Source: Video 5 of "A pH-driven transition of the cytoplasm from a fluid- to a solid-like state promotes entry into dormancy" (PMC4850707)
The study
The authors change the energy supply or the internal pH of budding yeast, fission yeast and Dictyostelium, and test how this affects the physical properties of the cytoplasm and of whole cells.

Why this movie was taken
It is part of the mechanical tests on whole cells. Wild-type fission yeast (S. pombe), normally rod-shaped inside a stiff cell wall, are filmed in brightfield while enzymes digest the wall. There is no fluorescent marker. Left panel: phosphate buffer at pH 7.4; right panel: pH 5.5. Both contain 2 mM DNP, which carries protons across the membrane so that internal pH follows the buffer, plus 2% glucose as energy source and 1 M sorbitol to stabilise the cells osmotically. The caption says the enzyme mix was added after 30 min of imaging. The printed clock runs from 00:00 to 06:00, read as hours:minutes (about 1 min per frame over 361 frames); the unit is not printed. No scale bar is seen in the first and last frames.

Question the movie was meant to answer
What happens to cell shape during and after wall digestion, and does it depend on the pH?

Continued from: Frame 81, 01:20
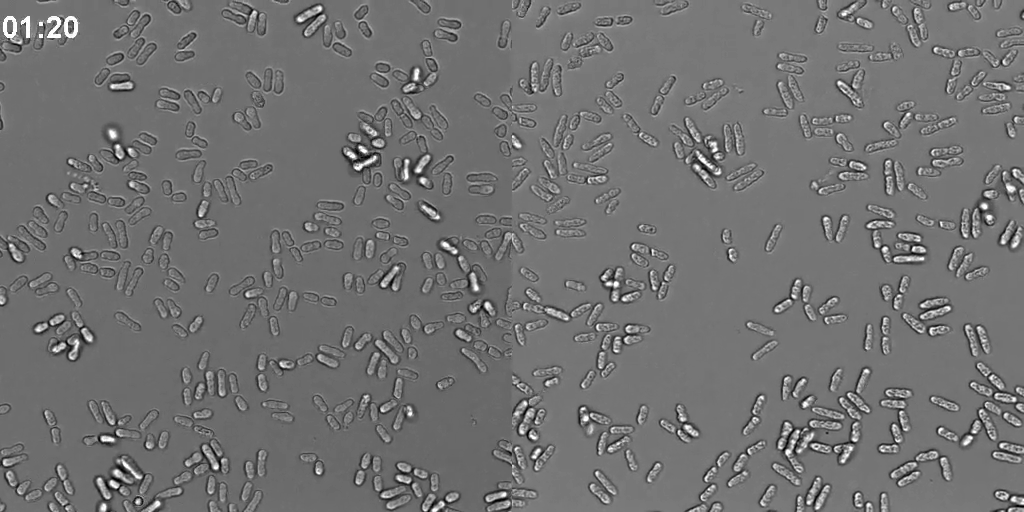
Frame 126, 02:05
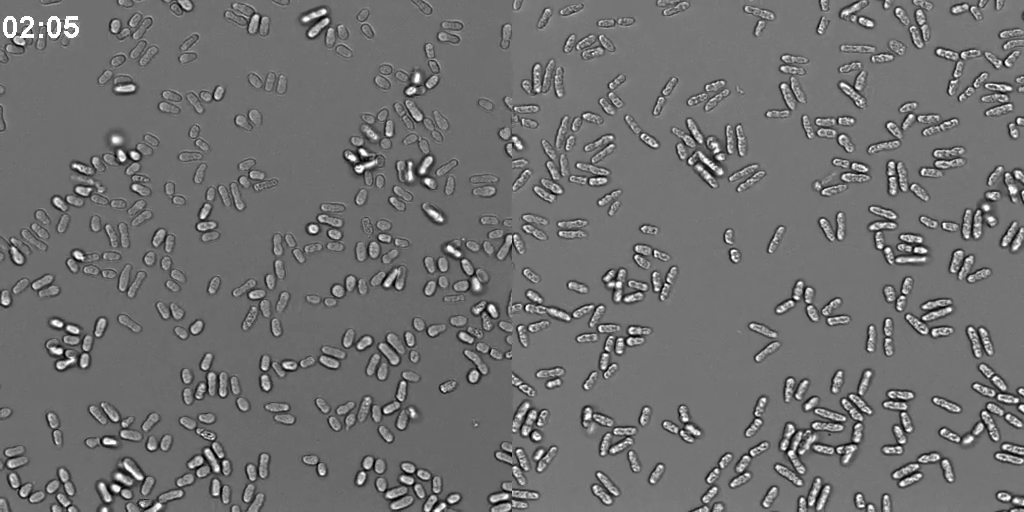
Near-neutral cells keep rounding as their walls weaken, while acidified cells stay elongated. At pH 7.4 separated cells gradually become shorter ovals, with the median length-to-width ratio falling from about 2.3 to 2.0, and a few are now nearly spherical, as expected when membrane tension and residual pressure reshape a cytoplasm that can flow. The progress is uneven: dumbbell-shaped cells and straight rods persist beside rounded neighbours, so wall remnants probably still restrain some of them.

A few pH 7.4 cells are mottled and ragged and are probably dead. At least one mottled rod already looked this way by 00:34, before any knob formed, and it has kept its rod shape, so such bodies need not be failed spheroplasts. Many formerly faint cells regain definite outlines and filled interiors, which confirms that their faintness was not general lysis.

At pH 5.5 nearly all cells keep their lengths and contacts some 95 minutes after the stated enzyme addition, with a ratio steady near 2.5. Several are knobbly, kinked or constricted, and these irregular outlines do not smooth out. A fluid interior released from its wall should have erased them, so they fit an acid-stiffened cytoplasm, although partly digested wall could also preserve them.

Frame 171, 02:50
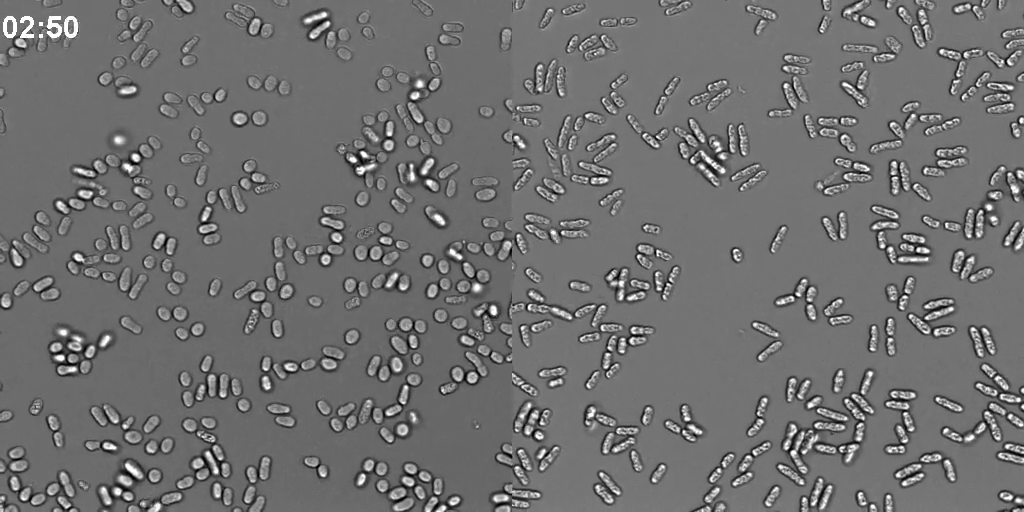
Near-neutral cells are now turning into spheroplasts in much greater numbers. Near-circular cells rise from about 1% to 16% of those outlined, and the discs are broader than the original rods, which fits a soft interior rearranging under membrane tension and residual pressure better than simple shrinkage. Rounding is staggered: one neighbouring pair becomes circular mostly between 02:12 and 02:20, and three adjacent cells are round by 02:28, while rods and dumbbells persist nearby. Cells sharing one buffer but rounding at different times suggest that local wall failure, more than cytoplasmic flow, sets the pace.

Without their walls, cells also seem to hold the surface less well. A round pH 7.4 cell slides away from its neighbour between 02:45 and 02:48, still intact. Mottled bodies drift through the field separately, already dead when they pass.

Almost all acidified cells remain rods. One, in a crowded group, turns into a faint elongated ghost between 02:25 and 02:26 without rounding first, a probable lysis beside unchanged neighbours. Another leaves an isolated pair at about 02:42, carried off. The contrast between pH values sharpens, and deaths point to enzyme acting at pH 5.5, but slower digestion is still not excluded.

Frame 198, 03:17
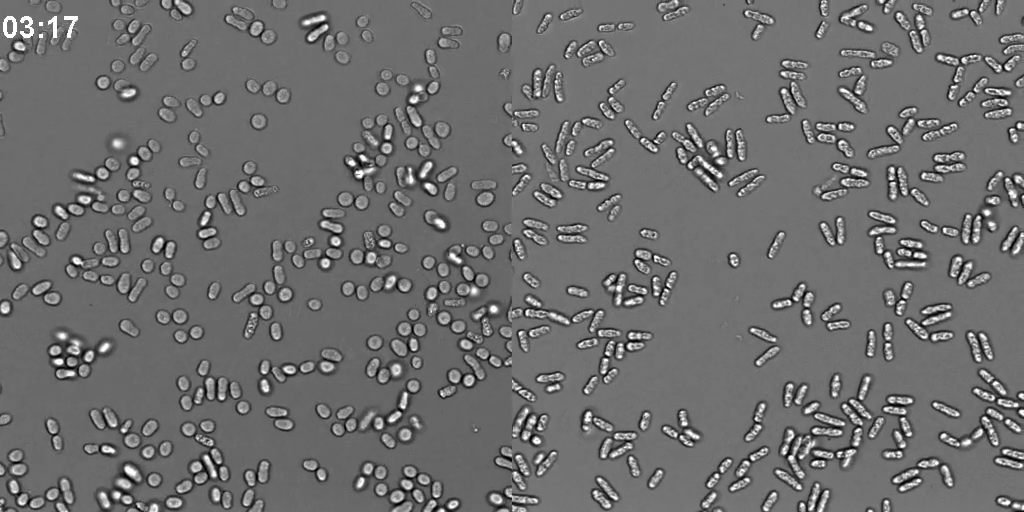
Near-neutral cells continue to become spheroplasts, adding steadily to those already round: near-circular cells now make up about 28% of those outlined, up from 16%. More ovals have shortened into discs, notably in the crowded groups, as expected when weakening walls release a cytoplasm that can flow. Yet rows of short rods and a few dumbbells keep their shapes beside round neighbours throughout, so rounding still probably waits on local wall failure. One of two adjacent round cells comes loose between 02:54 and 02:58 and drifts away as an intact disc, so it did not burst.

Acidified cells remain elongated nearly 2 h 50 min after the stated enzyme addition. Even tapered or knobbly cells keep their outlines, whereas a fluid interior free of its wall should smooth them out. This fits an acid-stiffened cytoplasm, though a partly digested wall could also preserve such shapes. Single rods appear beside settled clusters by 02:59 and 03:17, probably carried in by fluid, with no sign that attached cells there divided or rounded.

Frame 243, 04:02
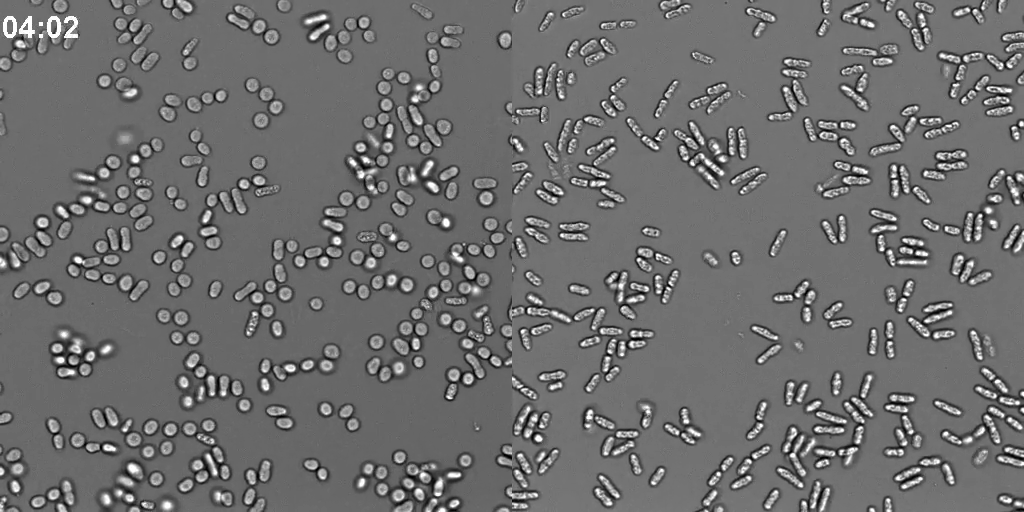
Near-neutral cells keep rounding: near-circular cells rise from about 28% to 41% of those outlined, while dumbbells and short rods persist beside them. One pear-shaped cell still had its uneven outline when it came loose, and became a plainer oval as it was carried to a neighbouring cluster. Its wall was probably still giving way. A whole chain of pH 7.4 cells lifts out of focus by 03:21 and is gone by 03:32; it detached and did not burst. A few mottled, ragged bodies among the spheroplasts are probably dead cells.

Acidified rods die in quick succession. One in a crowded group fades between 03:25 and 03:26 beside the ghost formed at 02:26, and one member of a side-by-side pair turns faint and ragged between 03:28 and 03:29 while its partner stays dark-edged, so focus cannot explain it. Each change is complete within a minute, as when a membrane ruptures and dense contents escape, and neither cell visibly rounded first. These probable lyses suggest that digestion has breached some pH 5.5 walls, which makes slow digestion a weaker explanation for the rods. However, the ghosts are still roughly elongated, so remaining wall may still shape them, and intact neighbours could be less digested.

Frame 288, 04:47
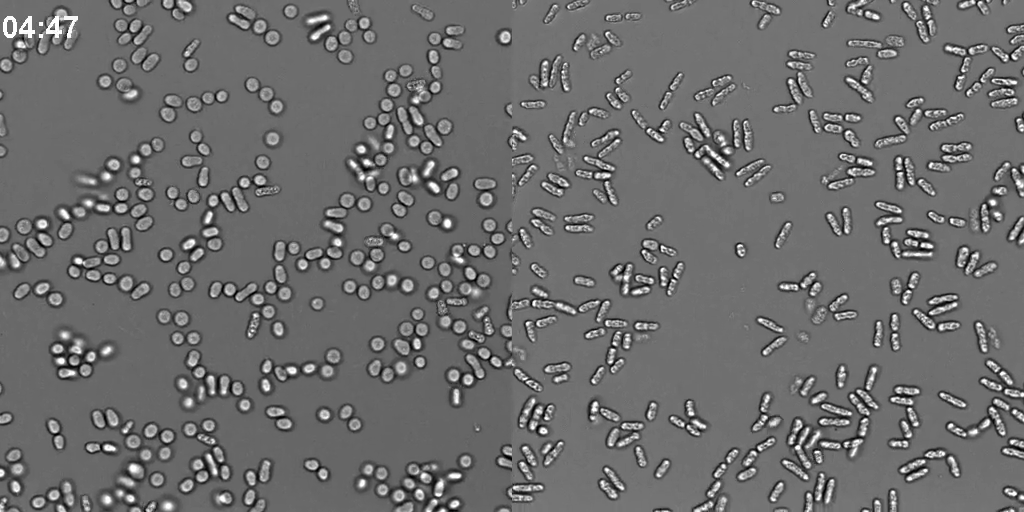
Acidified rods are now dying more often, still without visibly becoming spheres first. Single rods turn into faint, ragged ghosts between 04:14 and 04:15, 04:29 and 04:30, 04:35 and 04:36, and 04:39 and 04:40, in pairs or small groups spread across the field. Their neighbours stay dark-edged rods in the same focus, and each loss is complete within a minute, so these are probably lyses, with dense contents escaping or being diluted once the membrane fails. Another ghost, a broad mottled oval, is already faint when it drifts in by 04:10, so its death was not seen.

These losses add to the evidence that enzyme is breaching some pH 5.5 walls. Going from rod to ghost without a round stage fits an interior too stiff to flow, but a cell bursting through a local gap in an otherwise rigid wall could do the same.

Near-neutral rounding is slowing: near-circular cells rise only from about 41% to 49%, and the remaining short rods and dumbbells barely change, probably still held by wall. One disc merely shifts position, and a few mottled bodies are present there.

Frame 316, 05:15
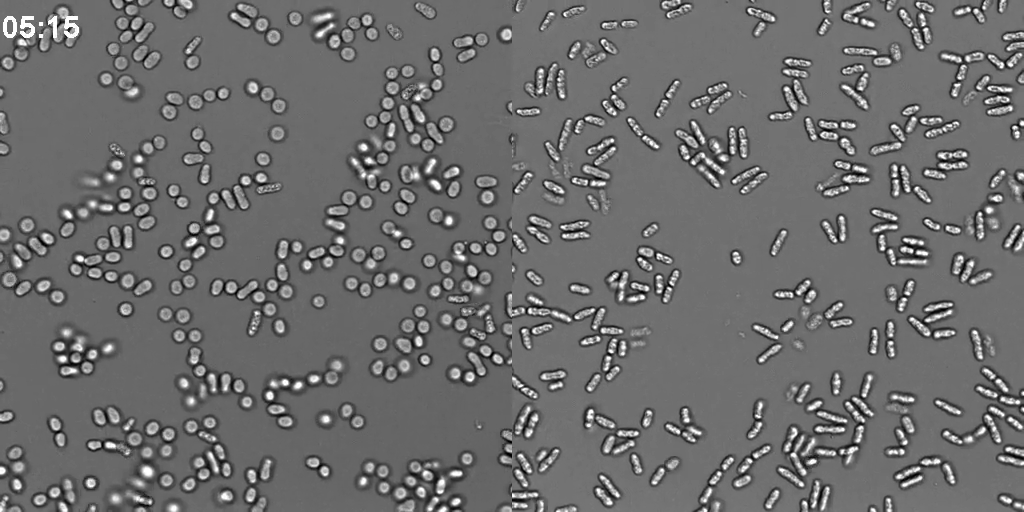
Acidified cells keep dying without first becoming spheres, while most of their neighbours stay rods. Beside one ghost already present at 04:47, the partner rod fades between 04:49 and 04:50, leaving two faint bodies side by side. A rod at the edge of another cluster becomes a ghost between 05:05 and 05:06, and the lower member of a stacked pair between 05:11 and 05:12 while its partner stays dark-edged. Each rod is lost within a minute, which fits abrupt membrane rupture better than gradual decline. The spread of these probable lyses fits walls being breached one cell at a time, but intact rods may still be wall-supported. A small cell that vanishes from open space was probably carried off.

Near-neutral spheroplasts barely change, and most persistent ovals and short rods hold their form. One attached oval becomes two-lobed by about 05:01 and stays so, perhaps because soft cytoplasm bulged through a local wall gap, although a tilt is possible. The disc that settles in open space by 05:10 arrived already round. Mottled bodies also drift in, so their deaths were not seen.

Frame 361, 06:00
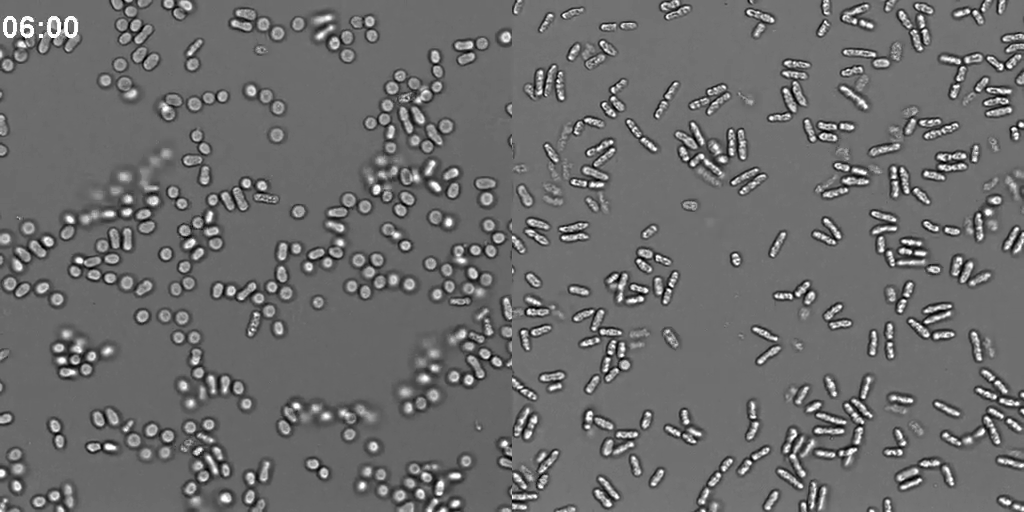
Near-neutral cells end the movie as stable spheroplasts, about half of them near-circular and most others oval, and what they now lose is their hold on the surface, not their shape. One chain is already lifting by 05:29, a second group peels away progressively from about 05:38, and another chain blurs between 05:52 and 06:00. Their cells rise while staying in contact and nearby attached discs stay sharp, so this is detachment, not lysis. Wall remnants or sticky material from dead cells may link them. About a fifth are still clearly elongated.

Acidified cells remain mainly rods five and a half hours after the stated enzyme addition, with deaths continuing. Rods become faint ghosts at about 05:24, two at 05:35 in one crowded group, and one at 05:51 beside dark-edged neighbours, each within a minute, still elongated and with no round stage. A small round cell that settles beside another cluster by 05:38 drifted in already round, so no rod rounded there. Shape therefore clearly depends on pH, in line with a stiffened acidic cytoplasm; without direct evidence that the surviving rods lost their walls, slower digestion could still contribute.

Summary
A stiff glucan-rich wall makes fission yeast a rod. Remove it, and a cytoplasm that flows should let membrane tension and remaining pressure round the cell, whereas a solid-like one could keep the rod. DNP ties internal pH to the buffer. From 00:00 to 00:30 cells at both pH values stayed walled rods, so neither DNP nor acidification alone visibly changed their shape. A blank frame at 00:31 and shifted fields at 00:32 fit the stated enzyme addition. At pH 7.4, round knobs pushed out of many cell tips between 00:35 and 00:38, joined daughters separated mostly by 00:50, and many cells looked oval or dumbbell-shaped by 01:20. Near-circular cells rose from 1% of those outlined at 02:05 to 16% at 02:50, 41% at 04:02 and about half from 04:47 on. Late on some groups lifted off while staying joined. At pH 5.5 few if any knobs formed and some daughters separated, but nearly all cells stayed elongated to 06:00, several with knobbly outlines. Scattered rods became faint ghosts without rounding, singly at 00:36 and 02:26 and often from 03:26.

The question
Shape during and after digestion depends on pH. Near-neutral cells bleb at their tips, then shorten and widen into ovals and discs (median length-to-width ratio about 2.7 falling to 1.2), while acidified cells stay rods (about 3 falling to 2.5 as daughters part, then steady) or die as roughly elongated ghosts. The movie answers why only partly. Knobbly outlines, separated daughters and lysis five minutes after enzyme suggest that walls are attacked at pH 5.5, which favours an acid-stiffened cytoplasm. However, nothing here shows directly that surviving rods lost their side walls, and the enzymes may work more slowly at that pH. A companion movie helps: a cell digested for 4.5 h in DNP at pH 6.0, described as a spheroplast, was still a rod and rounded within about 15 min of a wash into growth medium. Each condition here is one field.

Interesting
1. Tip knobs appear on many pH 7.4 cells within minutes of enzyme (about 65 small round bodies at 00:37 against a background-level dozen or fewer at pH 5.5). A fluid cytoplasm probably squeezes through the first wall gap where an acid one does not; the difference is clear, the cause moderately sure, since gaps could open later at pH 5.5. Test: image a wall stain and a cytoplasmic marker through this window, with enzyme activity matched between buffers.

2. Acidified rods turn into ghosts within a single minute and without a round stage (00:36, 02:26, 03:29, 04:40, 05:35). The contents may be too stiff to flow when the membrane fails, or cells may burst through a gap in an otherwise rigid wall. I am sure of the sequence, unsure of the cause. Test: combine a wall stain with a membrane-permeability dye.

3. Neutral neighbours round hours apart although many walls were breached early, and about a fifth stay elongated to the end. In a companion movie of glucose-fed cells in growth medium without DNP, most are round two hours after enzyme. Leftover wall, slower digestion in this buffer or a cytoplasm partly stiffened by DNP could explain the delay; unsure. Test: relate residual wall stain and tracer-particle motion to rounding time in single cells.

